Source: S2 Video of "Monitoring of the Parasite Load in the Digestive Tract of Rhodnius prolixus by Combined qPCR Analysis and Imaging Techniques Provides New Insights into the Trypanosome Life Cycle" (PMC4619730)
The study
The authors feed adult female Rhodnius prolixus (a blood-feeding bug that transmits Chagas disease) on rabbit blood containing Trypanosoma cruzi, then follow the parasites in three gut segments (anterior midgut, posterior midgut, hindgut) by qPCR, bioluminescence and fluorescence microscopy.

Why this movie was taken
It is one of three movies, one per gut segment; this one is the posterior midgut, 7 days after the infecting meal. Parasites (Dm28c clone, fed as epimastigotes, about 10 million per ml of blood) express GFP, so they appear green; the insect tissue carries no added marker. According to the methods, guts were dissected in PBS, mounted under a coverslip and viewed unfixed by widefield epifluorescence. Single panel, with black side borders. No clock or scale bar is visible; frame interval and scale are not stated. Many frames are repeats (about 74 distinct of 710).

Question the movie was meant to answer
What do the parasites in this gut segment look like, how are they distributed, do they move, and how do they relate to the gut tissue?

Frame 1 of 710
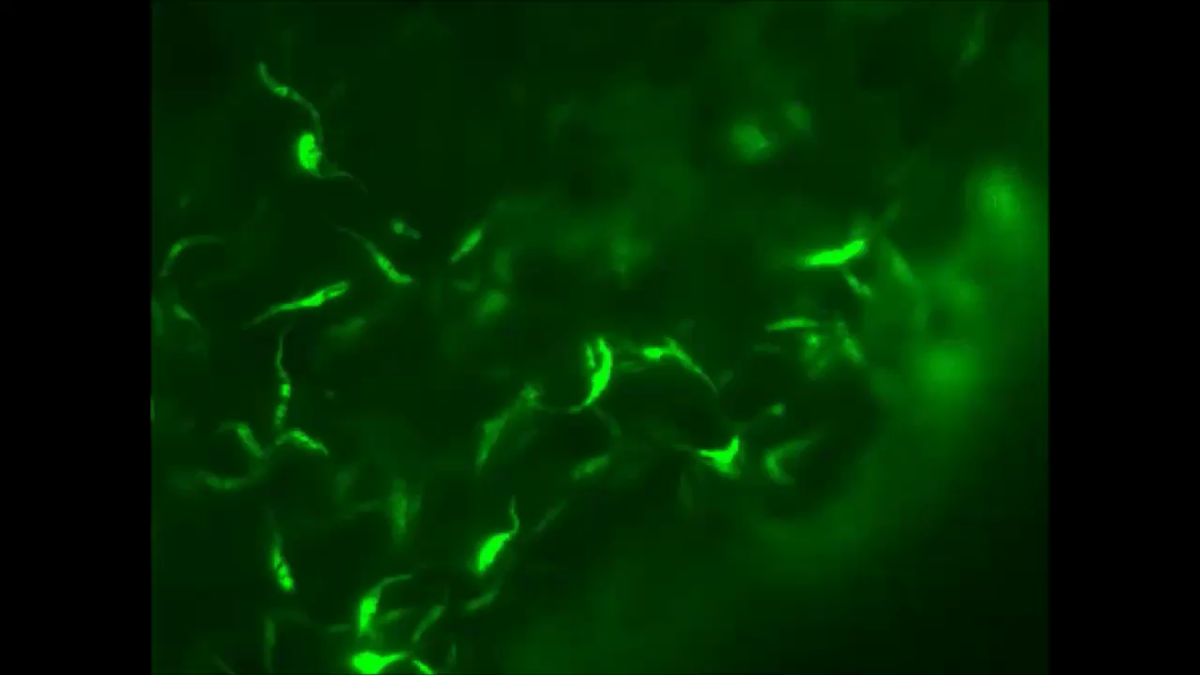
The posterior midgut of *Rhodnius* is where most of the blood meal is digested, and it is known from other work as the main site where *Trypanosoma cruzi* multiplies. There, epimastigotes divide by binary fission and can attach to the perimicrovillar membranes, lipid layers that the epithelium lays over its microvilli. Each swims with a single flagellum, attached along part of the body by a membrane fold. Some parasites later reach the hindgut, where they can become infective metacyclic trypomastigotes. The movie asks whether parasites here are alive and motile a week after feeding, and whether they are free or bound to tissue.

At this point the segment holds a sizeable population, a few dozen GFP-expressing parasites scattered individually or in small groups rather than as a continuous carpet on the wall. Most are slender, often curved, and taper to a thin end that is probably the flagellar end, consistent with epimastigotes. Dark gaps in several bodies probably mark organelles or vacuoles that exclude GFP. Bright, forked cells could be dividing or merely overlapping. The diffuse glow beside them is probably autofluorescent gut tissue or contents plus out-of-focus parasites, so attachment cannot be judged yet; nor can motility from one frame.

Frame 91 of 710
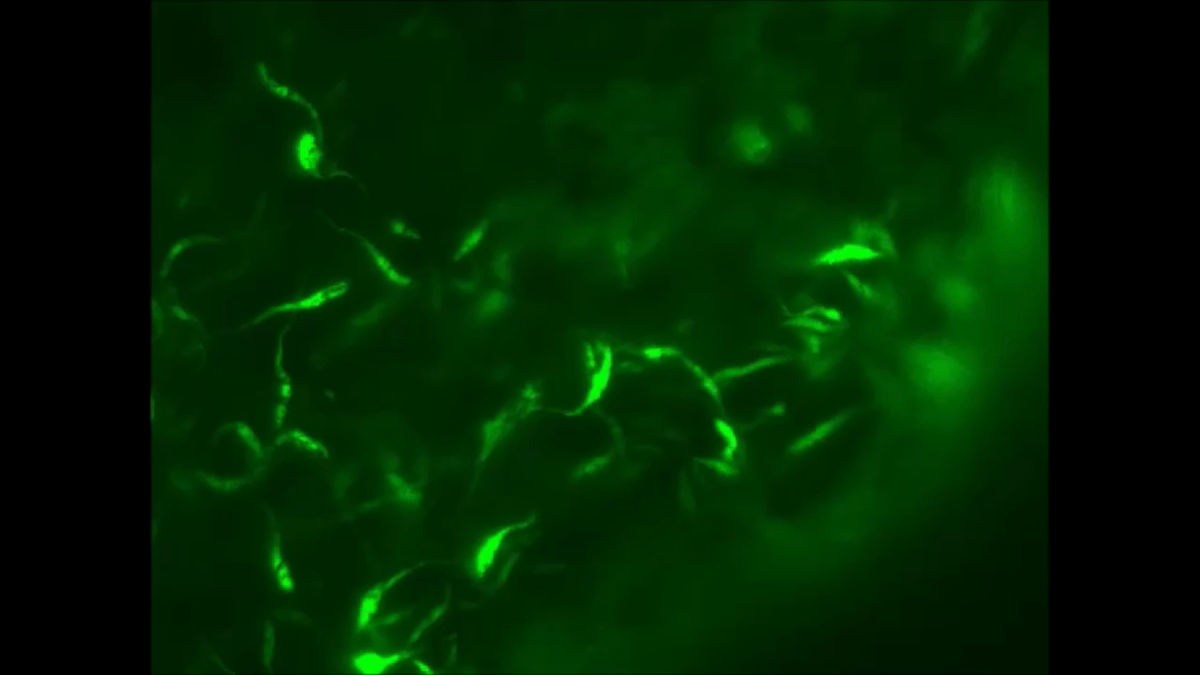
At least some of the parasites are alive and motile a week after the meal. One slender parasite travels from the cluster beside the glowing tissue to the end of the curved parasite at mid-field, and it probably came out of the glow just before. Its neighbours stay put, so its own flagellum, rather than fluid flow, must be driving it. In trypanosomatids generally, flagellar waves usually run from tip to base and pull the cell flagellum-first.

Other parasites flex without going far: a sharply bent one near the tissue straightens, the bright one above it rocks and shifts slightly, and one lower down swings its thin end, consistent with a beating flagellum. The bright forked shape now separates into a hooked body and a second one beneath, favouring overlap over division.

Most parasites farther from the glow barely move. They may be attached, held in gut contents, pressed by the coverslip or simply inactive; stillness alone does not show attachment.

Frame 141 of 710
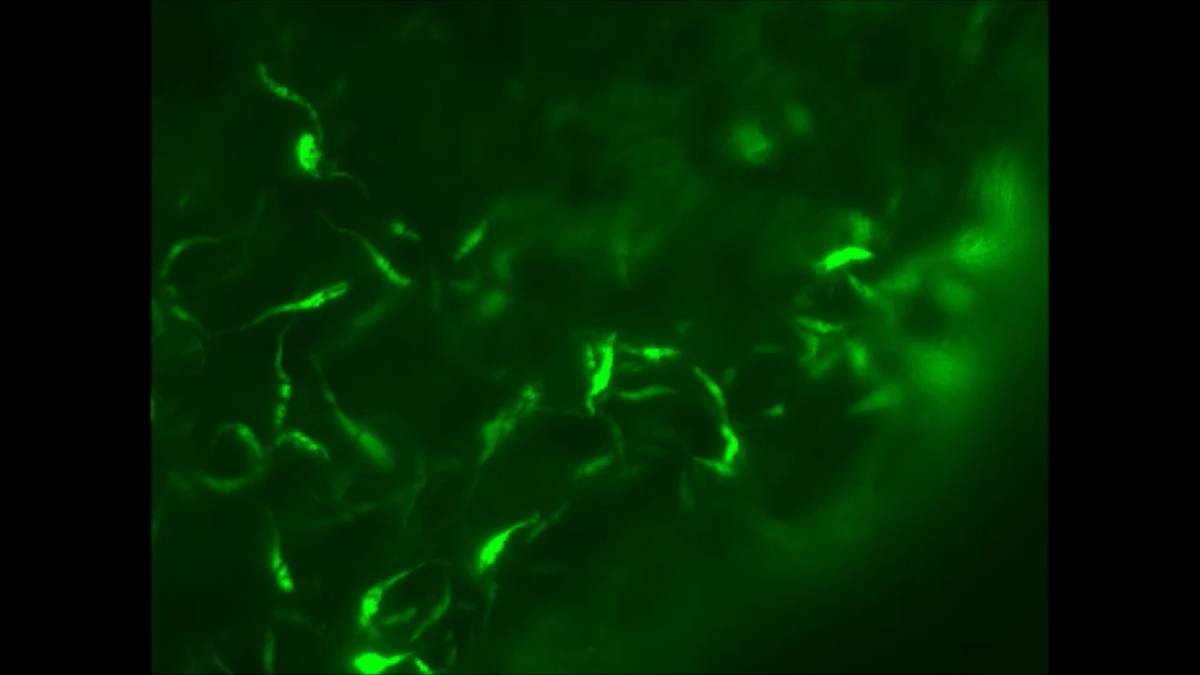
Individual parasites swim independently, in different directions. The swimmer from the tissue-side cluster slides across the mid-field arc and reaches the bright hooked parasite, so its contact with the arc was passing, not attachment. Meanwhile a slender parasite near the glow moves the opposite way, toward the tissue, and blurs as it leaves focus. Opposed paths among still neighbours argue further against fluid flow.

Farther from the tissue, a third parasite comes out of a blurred patch and advances with its tapered end leading, supporting flagellum-first swimming if that is the flagellar end. Beside the glow, the brightest parasite arches and straightens in place and the cluster below rearranges; such flexing could mean tethering or crowding.

The arc I called one curved parasite now shows a gap, so it was probably at least two cells. Most parasites away from the tissue still hold position, so free and stationary cells coexist; the swimmer approaching the tissue has not been shown to bind it.

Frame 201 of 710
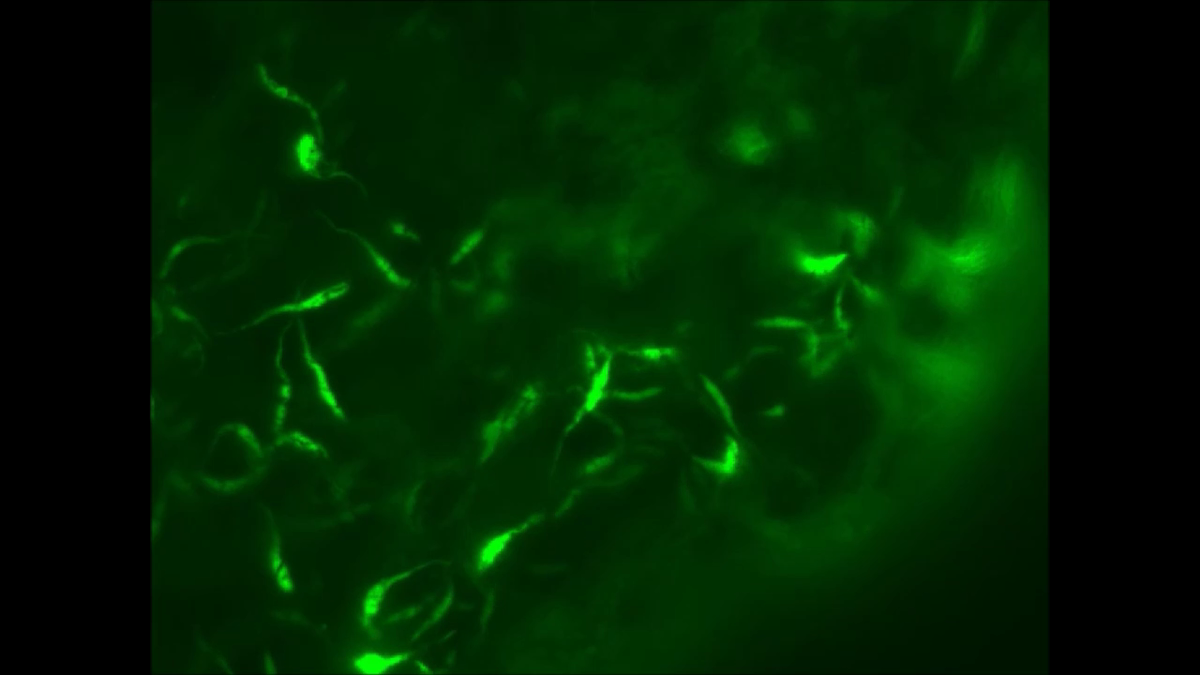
The motile parasites keep swimming and flexing independently. Away from the tissue, the parasite that had emerged from blur advances through the whole interval, tapered end first, until its thin tip meets a striped, stationary cell. That strengthens the case for flagellum-first swimming, and its advance does not stop at the contact. At mid-field, by contrast, the swimmer that had crossed the arc almost halts beside the bright hooked parasite; collision, crowding or adhesion could each hold it there.

Beside the tissue, the brightest parasite shifts slightly away and reverses its bend late on, as a beating flagellum would make it do. Below it, one slender cell slides away from the tissue while another comes into focus, so this cluster is not a fixed attached layer. The swimmer heading for the tissue fades from focus without visibly binding. Nearby patches of glow also change shape while surrounding parasites hold still, so part of the glow is probably moving, out-of-focus parasites, although local tissue movement could contribute.

At mid-field, a bright parasite extends its thin end and another folds sharply, while most distant cells remain stationary.

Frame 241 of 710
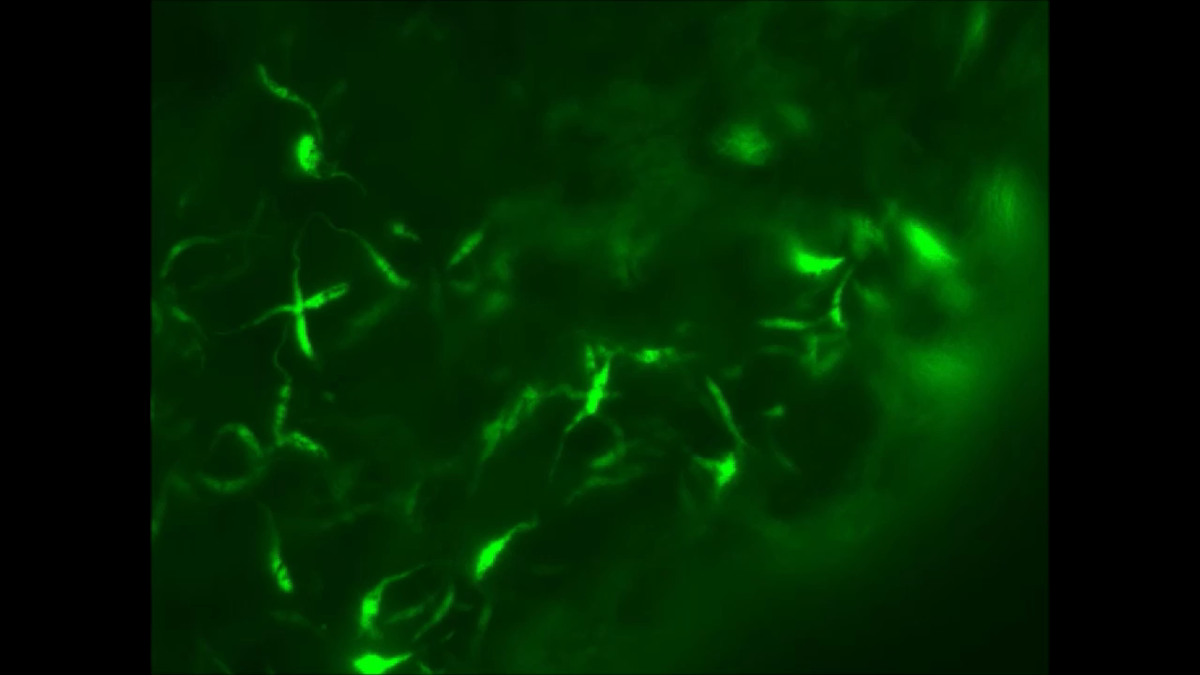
Swimming parasites slip past stationary neighbours, showing that contact in this crowded gut material need not mean binding. The parasite whose tip had reached the striped cell crosses it without pausing, tapered end leading and faster than before, while the striped cell stays put. The pair now forms a cross, probably because they lie at slightly different depths, and the swimmer's thin leading end, probably its flagellum, bends toward a neighbour's tip.

At mid-field, the swimmer that had stalled beside the bright hooked parasite moves again and slides across it, so a slender process disappears from the tissue-facing side and emerges on the opposite side. Its halt was therefore not lasting adhesion, and the branched outline there comes at least partly from overlap rather than division.

Beside the tissue, a diffuse patch gradually sharpens into a bright spindle, probably one parasite or a tight group coming into focus. This strengthens the idea that parasites contribute to the glow, without showing attachment. Most distant cells remain still.

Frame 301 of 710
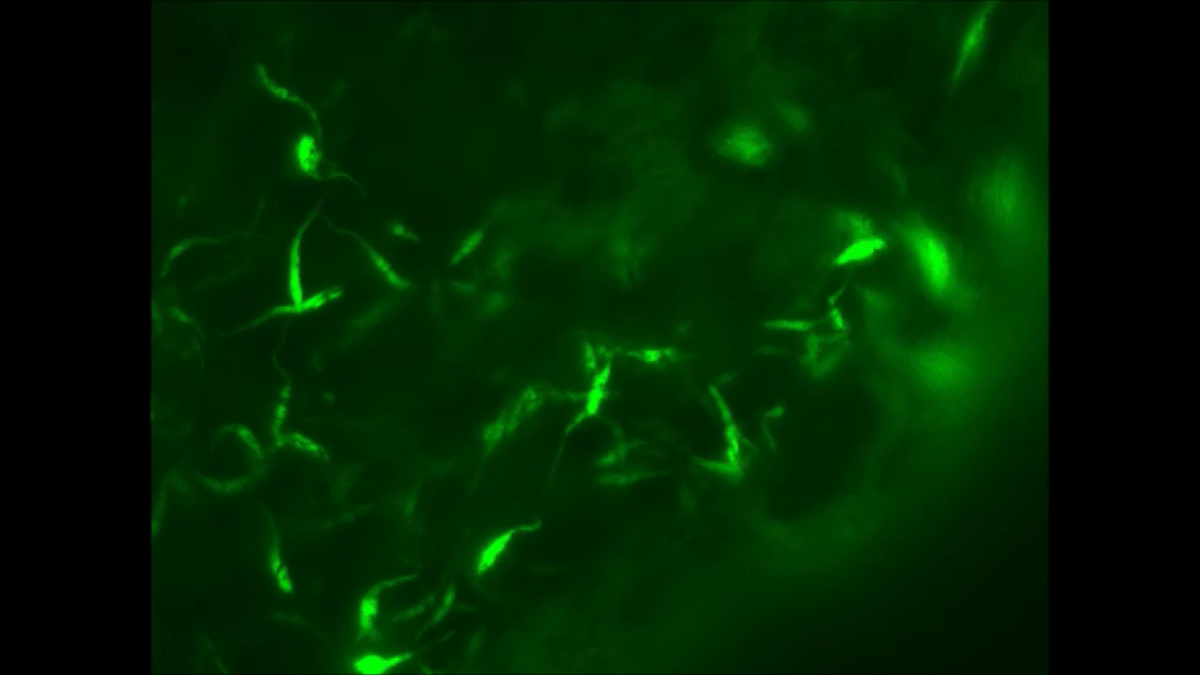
Free parasites keep threading through the stationary ones under their own power. The swimmer crossing the striped cell continues tapered end first until its trailing end lies almost over that cell, turning their cross into an inverted T. It slows to less than half its previous pace, so some drag is possible, but the striped cell hardly moves and the passing body neither stays fixed to it nor pulls it along.

Beside the tissue, the brightest parasite, which had been flexing in place, unbends and slides steadily toward the glow. If it was tethered earlier, the hold was loose or temporary. The neighbouring spindle first shifts one way, then swings back, turns and blurs, as a live cell moving in depth would; it still shows no fixed attachment.

At the end of the slender parasite nearer mid-field, a compact, three-pointed bright cell abruptly lengthens along its neighbour midway through the interval. It probably unfolds or tilts into the focal plane, which would explain the change better than division. Another spindle sharpens at the field's tissue-side edge, while most distant parasites remain still.

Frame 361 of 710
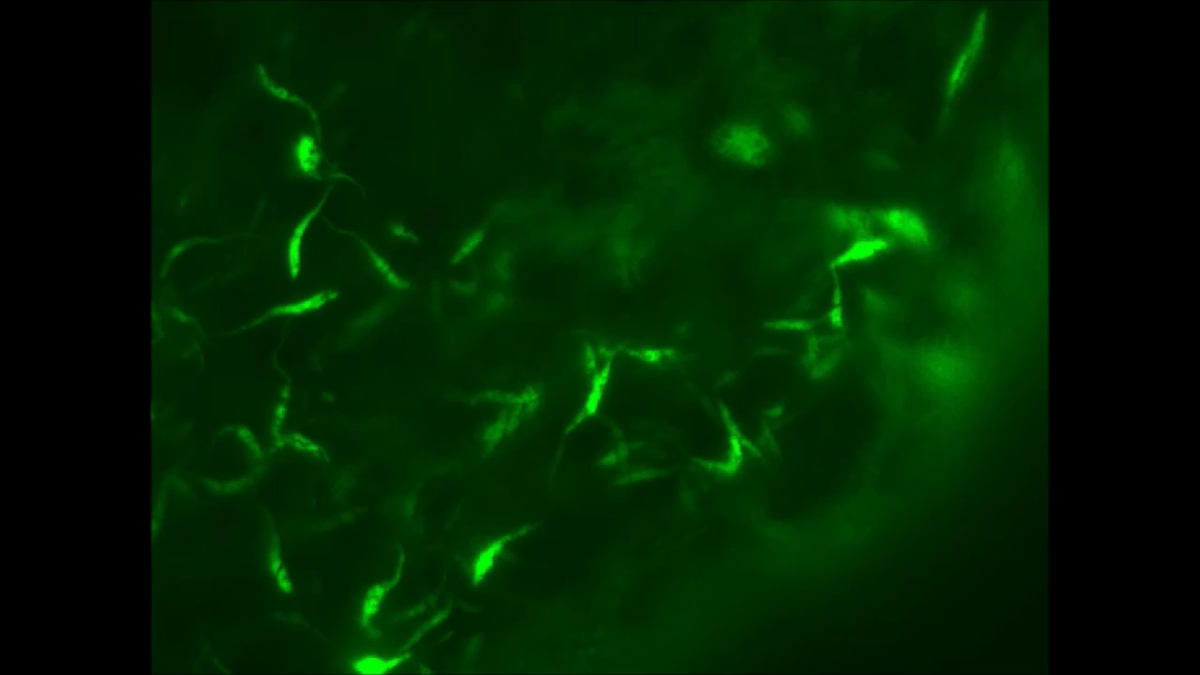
The swimmer fully clears the striped cell without dislodging it: the inverted T opens into a gap as the swimmer advances tapered end first. The striped cell now shows as one intact, tapered body, so their contact was only overlap or a passing touch.

Beside the tissue, a small parasite's thin process hooks, then straightens until it meets the tip of the brightest parasite. It is probably a flagellum caught mid-beat, though a separate thin cell is possible; meeting in projection does not show binding. The brightest parasite drifts away from the glow and then swings back, so its slide toward the tissue was not sustained. The blurred spindle shortens and moves alongside it, consistent with tilting and swimming out of focus.

At mid-field, the swimmer that had been lying across the bright hooked parasite slides free and moves over a granular neighbour, still heading away from the tissue. It is most probably the same cell that left the tissue-side cluster early on, so one parasite travels in bouts and lingers against neighbours in between. Near the field's lower edge, a stationary body swings its thin end sharply, so holding position does not mean inactivity.

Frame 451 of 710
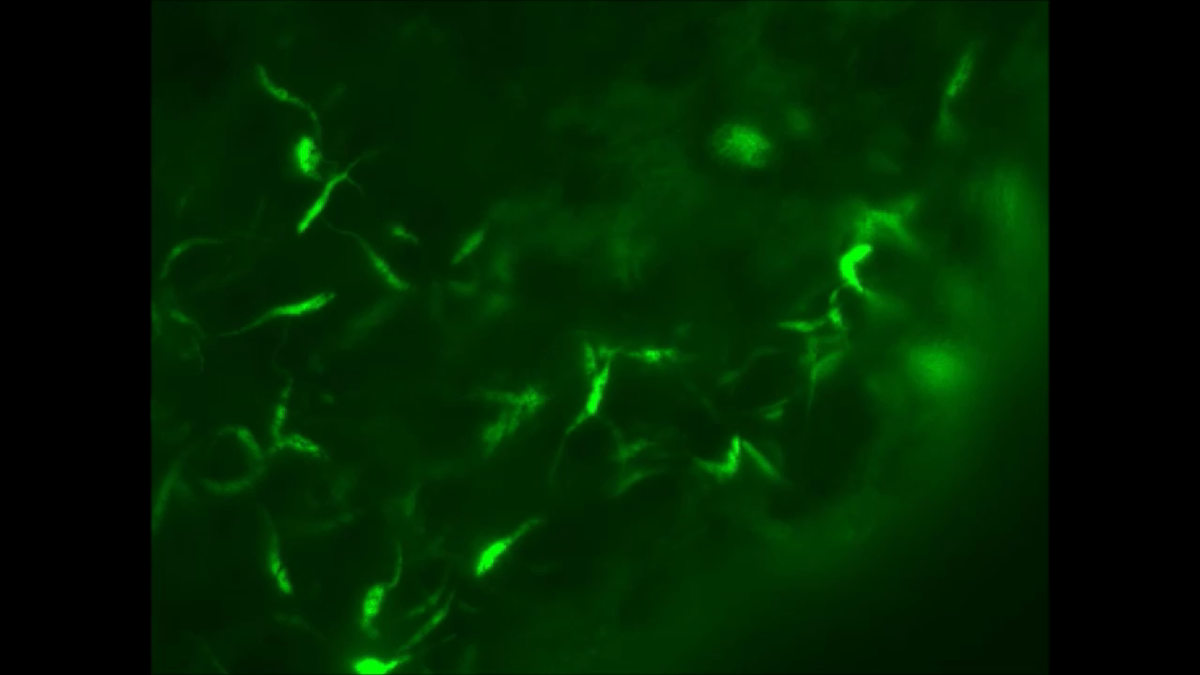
The brightest parasite beside the tissue makes an active turn, steering with its thin end. It first shifts toward the glow, breaking its apparent contact with the small parasite's process. Its own thin end then swings toward the lower cluster and the body follows, curling into a C as it leaves the blurred patch. The thin process hooks back with the small parasite, which supports a flagellum and shows the meeting was not lasting adhesion.

Away from the tissue, the swimmer that cleared the striped cell straightens and keeps advancing tapered end first, its tip now crossing a neighbour's thin end. At the tissue-side edge, a spindle slides along its own axis and blurs, probably swimming in depth.

In a V-shaped group at mid-field, one arm shrinks as another lengthens toward the tissue. A cell sliding or bending across its neighbours explains this better than division. Most distant cells still hold position.

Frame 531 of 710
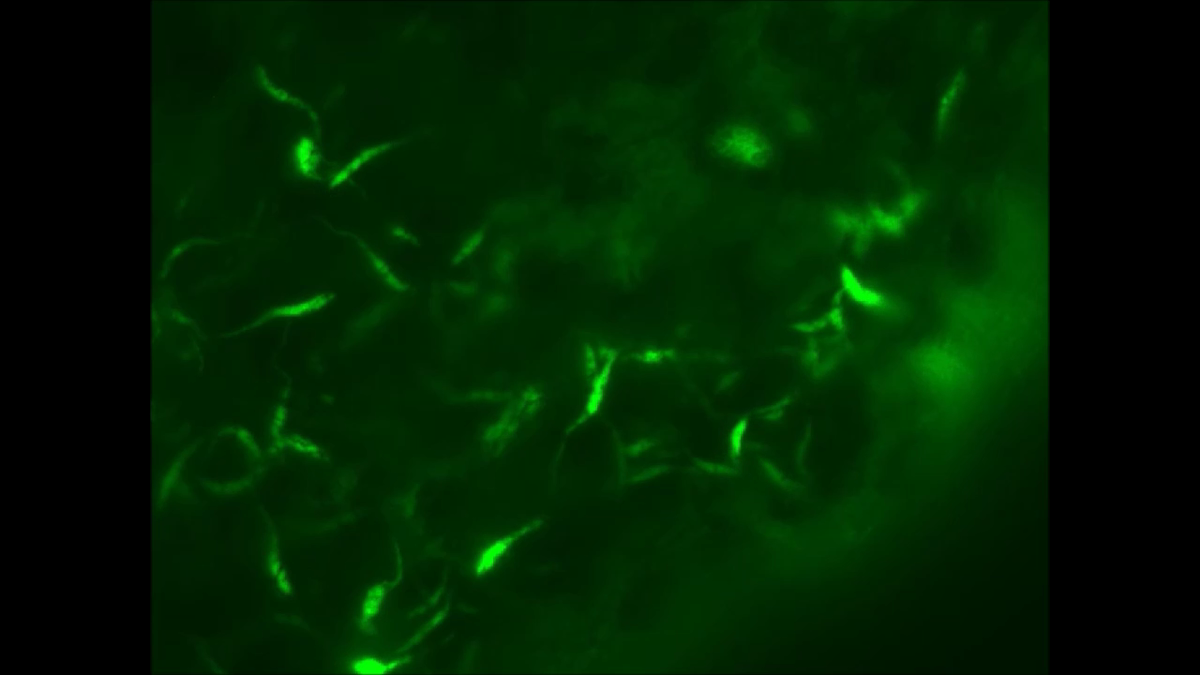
The brightest parasite completes its turn and heads back toward the tissue. Its body slides forward around its own bend behind the thin end, slowly at first. Late in the interval the C opens and the cell points into the glow. This is active steering, probably by the flagellum, and further evidence that it is not anchored at one spot.

From the cluster below, a slender, dim cell slides out and away, bending as it goes. It had looked like a thin tail of the cluster, so that tail was at least partly a separate parasite. Above, the blurred patch lengthens and breaks into several parts, consistent with motile cells shifting in depth.

The zigzag group nearby opens into separate bodies as one arm moves off and the middle cell shortens and broadens, favouring overlap over division. Away from the tissue, the established swimmer advances tapered end first past another neighbour's thin end. Most distant cells still hold position, and none is shown to bind the wall.

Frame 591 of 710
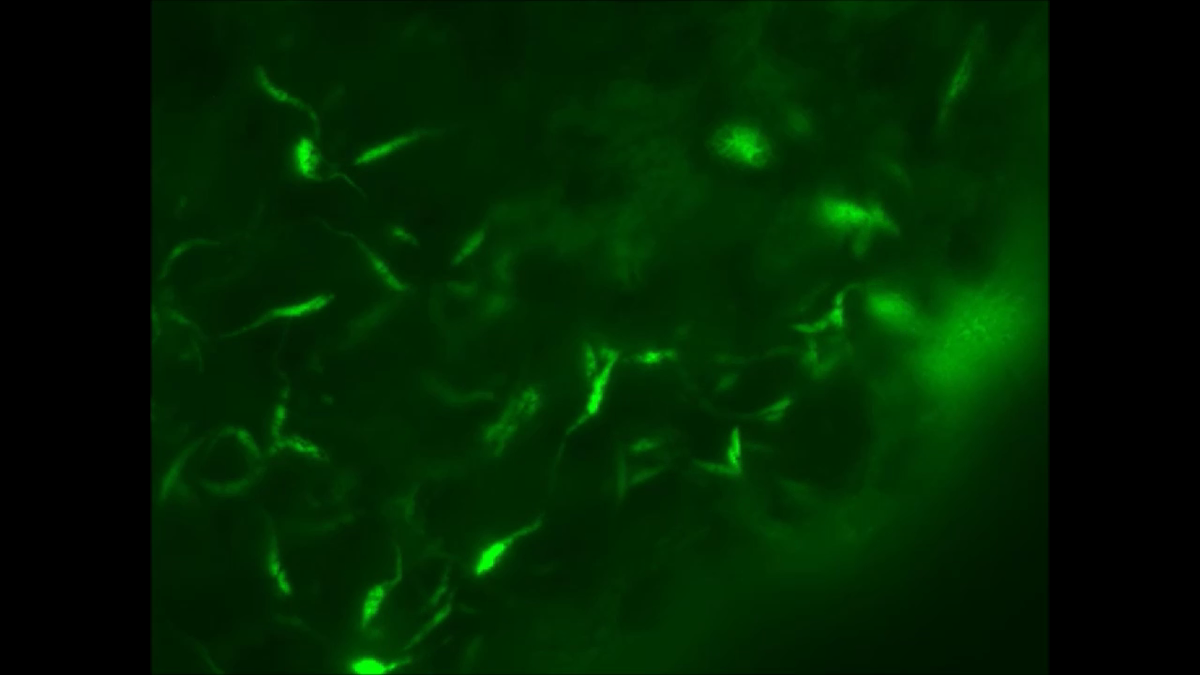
The brightest parasite swims on from its turn toward the tissue and leaves the focal plane: its body first swings into line, then advances slightly and steadily blurs. It is probably tilting or descending, and no binding is shown. A thin arc joins its trailing side to the small parasite in projection. This probably remains the small parasite's flagellum, but it could be a trailing process of the brighter cell.

From mid-interval, the neighbouring glow brightens and gains fine texture while the brightest parasite is still separate from it. Defocused light from other parasites or from tissue shifting in depth could explain this, so it does not establish a wall-attached population.

Farther away, the established swimmer pulls clear of the compact bright cell, tapered end leading, exposing a curved thin process beside that cell, probably the compact cell's own flagellum. Closer to the tissue, two slender cells fade early, consistent with movement in depth, and the blurred group draws together as one arm fades. Most distant parasites stay put.

